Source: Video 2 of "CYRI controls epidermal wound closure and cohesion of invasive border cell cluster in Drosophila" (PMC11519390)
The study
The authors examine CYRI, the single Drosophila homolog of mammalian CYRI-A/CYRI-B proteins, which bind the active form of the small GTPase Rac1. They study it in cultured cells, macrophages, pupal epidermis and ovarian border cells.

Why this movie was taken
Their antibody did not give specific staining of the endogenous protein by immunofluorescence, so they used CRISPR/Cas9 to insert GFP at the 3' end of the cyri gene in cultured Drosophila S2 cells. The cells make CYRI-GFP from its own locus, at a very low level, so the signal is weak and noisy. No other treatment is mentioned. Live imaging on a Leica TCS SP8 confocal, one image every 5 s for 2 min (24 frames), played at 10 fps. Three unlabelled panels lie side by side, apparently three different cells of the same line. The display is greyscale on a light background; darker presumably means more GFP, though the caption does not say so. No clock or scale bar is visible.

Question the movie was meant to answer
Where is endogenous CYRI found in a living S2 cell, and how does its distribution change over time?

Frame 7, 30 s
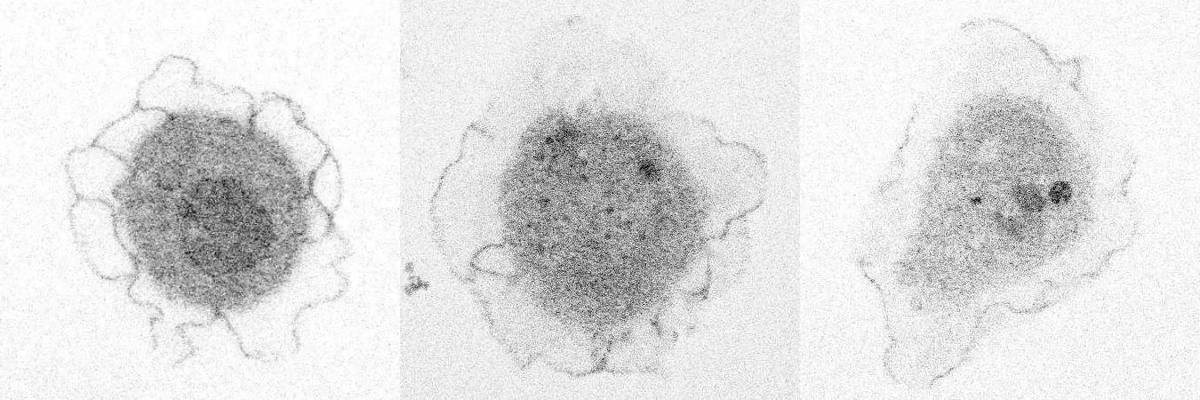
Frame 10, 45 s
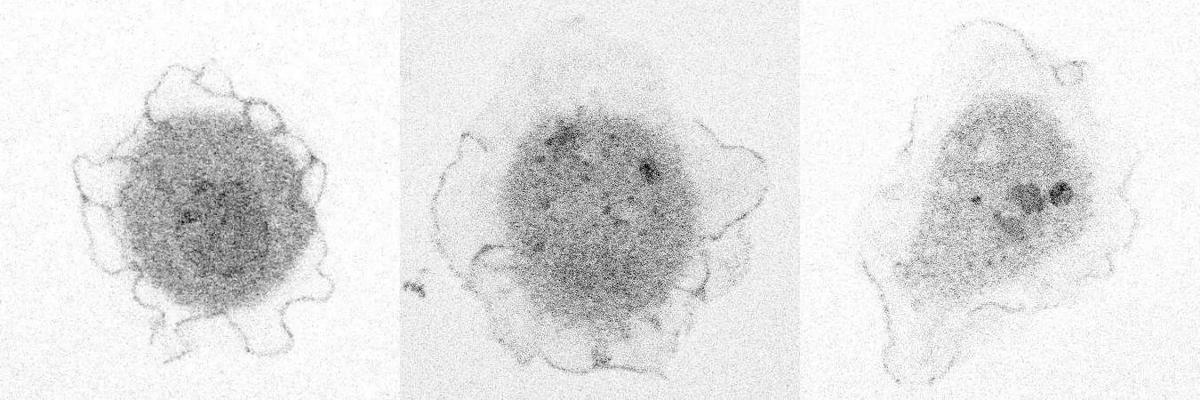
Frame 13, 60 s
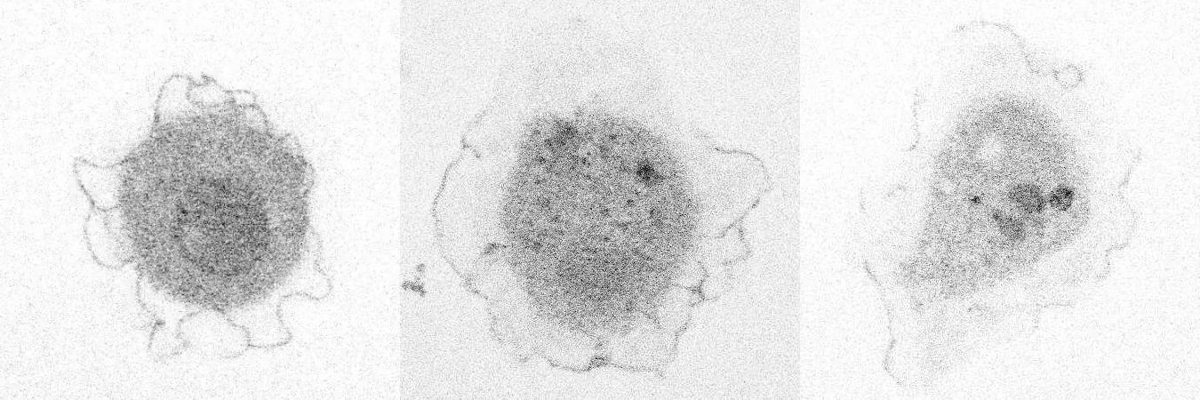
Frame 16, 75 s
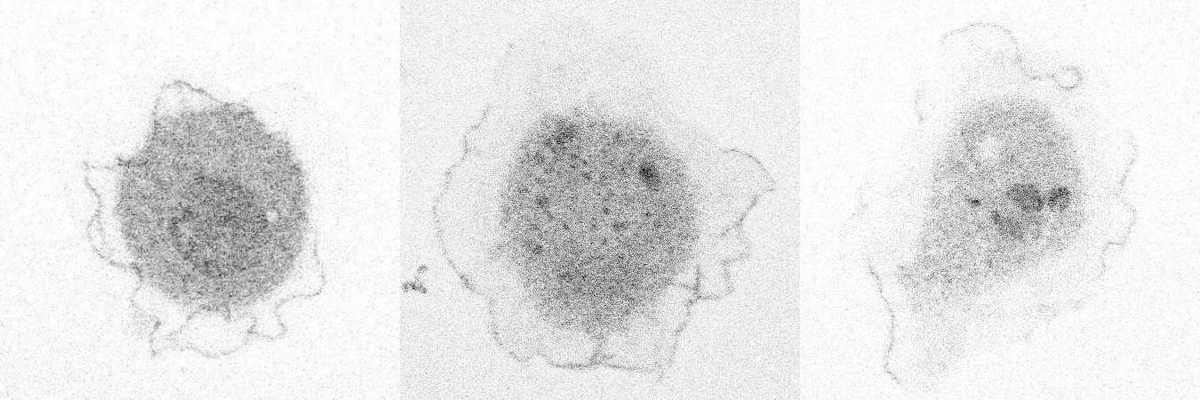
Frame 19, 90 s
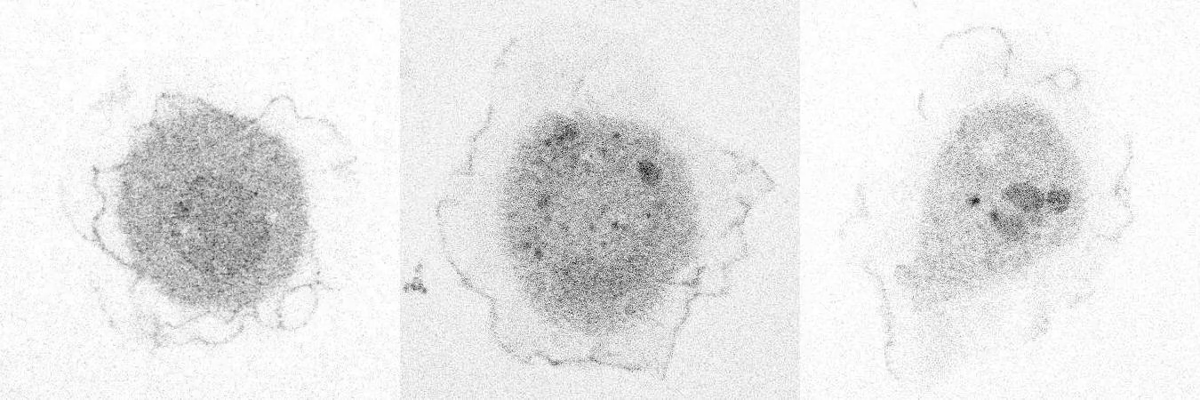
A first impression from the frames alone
New sheets spread with an unlined front, and the CYRI-GFP line appears only once they slow or draw back. Seen: in three places a pale sheet without a sharp rim extends first. A CYRI line appears later, about 10-15 s later in the first cell and over 30 s later in the second. In the first cell's lower-right flank, the line forms closer to the body than the hazy front had reached. Established: mammalian CYRI binds active Rac1 and restrains SCAR/WAVE-driven protrusion. Inference: CYRI may be recruited with a delay and mark the end of a protrusion, as delayed negative feedback would. The alternative is that flat sheets lie outside the focal plane and their rim becomes visible only when it lifts or folds.

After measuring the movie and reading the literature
Some cell sheets gain a CYRI rim late
In two of three fly cells, 6 of 11 advancing sheets (none of 4 in the third cell) gained a darker CYRI rim around the time they stopped, but only 3 of 11 were clearly rimless first, and one-colour, one-plane images cannot tell late arrival of CYRI from the sheet edge tilting or folding up.

The test that would decide this, CYRI against a membrane marker in depth, cannot be run: the movie has one channel and one plane. What follows is what is seen; the cause is untested.

A sheet pushed out by Rac1 and Arp2/3 must stop, and CYRI, which binds active Rac1, is a candidate brake. The first reader saw new sheets spread without a CYRI-GFP rim and gain one when they slow.

That sequence is real in some places. In cell 1 a faint lower-right sheet becomes a broad band at 20 s and a thin line by 30 s, further in. In cell 2 a small right sheet advances about 10 pixels with rim contrast near zero for 30 s, then holds with contrast around 15-22. The large right sheet is lined from the start.

It is not a rule. Of 11 advancing sheets, 6 gain rim contrast around the stop: 2 of 3 in cell 1, 4 of 4 in cell 2, 0 of 4 in cell 3. Only 3 of 11 go clearly from unlined to lined, 3 are already lined while advancing, and 2 never gain a rim. In cell 2, advancing sectors gain more contrast than others, with wide overlap. Speed and rim correlate with opposite sign in cell 3.

Does CYRI arrive late, or does membrane turn edge-on? For geometry: the cell-1 band holds about as much GFP as the line it becomes; in cell 1, 21 of 23 newly appearing lines move inward, like ruffles; the unlined top sheet of cell 2 is blurred. Against: in cell 2 the rim band gains GFP in 3 of 4 event sectors, more than in three controls, and two unlined fronts look fairly sharp. Late recruitment would give this; so would an edge rising into the section. I favour geometry at about 60%, an inference.

Fig. 2D prints the cell-1 event as enrichment at lamellipodial protrusions and plots no delay; Figs S1 and S2 do not show CYRI-GFP. Its labels advance 10 s per movie frame against 5 s in the legend, so delays are uncertain twofold. The nearest result is CYRI-A rising on macropinocytic cups about 50 s after RAC1 starts to build up. New would be only the same order for endogenous fly CYRI on some flat sheets.

CYRI-GFP with a membrane marker in fast stacks, plus a CYRI that cannot bind Rac1, would decide: a rising ratio supports recruitment, an unchanged one geometry.

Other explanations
1. Delayed recruitment of CYRI by active Rac1 at the end of protrusion (about 28%). For: 6 of 11 sheets gain contrast at or after the stop; rim-band GFP rises in 3 of 4 cell-2 event sectors; one unlined front looks fairly sharp; CYRI-A behaves so on cups. Against: only 3 of 11 clear unlined-to-lined cases; 0 of 4 in cell 3; 3 of 11 lined while advancing; no net gain when the cell-1 line forms.
2. CYRI passively follows Rac1-GTP, lowest at peak protrusion and highest at peak retraction speed in human cells. About 5%; no Rac1 reporter here, untested.
3. Ruffle or macropinocytic cup closure; overlaps with geometry, and the paper marks a ring in cell 3 as macropinocytic.
4. Bleaching, noise or display: under 5%; bleaching works the wrong way. Chance variation between edges contributes, given the wide overlap with non-advancing sectors.

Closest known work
Nearest: PMC8236918 (opened). CYRI-A is diffuse early and rises sharply after about 50 s of RAC1 accumulation on macropinocytic cups, needing RAC1 binding. Same: delayed arrival in a Rac1-driven structure. What would be left as new: the same order for endogenous Drosophila CYRI at a flat sheet rim, seen in a subset of sheets and without a membrane control.
PMC10212538 (opened): feedback-loop hypothesis; ruffles arise when a lamellipodium lifts off.
PMC6682259 (opened): CYRI-B restricts protrusion lifetime; leading-edge recruitment seen only in fixed cells.
PMC7955166 (opened): CYRI-B as local inhibitor thought to be recruited by active Rac1.
PMC8942371 (opened): Rac1-GTP low at peak protrusion, high at peak retraction speed; no CYRI.
PMC8042924 (opened): Rac1-induced ruffles are folded lamellae and collapsed folds appear very bright.
PMC12718634 and PMC11219039: abstracts only. Fort et al. 2018 was not found by the searches and not read.

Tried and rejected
Whole-edge velocity-contrast correlation: signs differ between cells and cell-1 segmentation jumps. First edge-width fit (sigma 5.9 px) for the small cell-2 sheet was not confirmed by refits with simulated controls, so 'all unlined fronts are out of focus' was dropped. 'Sharpening without gain' was tested in cell 2 and failed in 3 of 4 sectors, so it is now claimed for cell 1 only. 'A line appears only once they slow' was rejected as a rule: 3 of 11 sheets were lined while advancing. A membrane-normalised ratio is impossible with one channel.

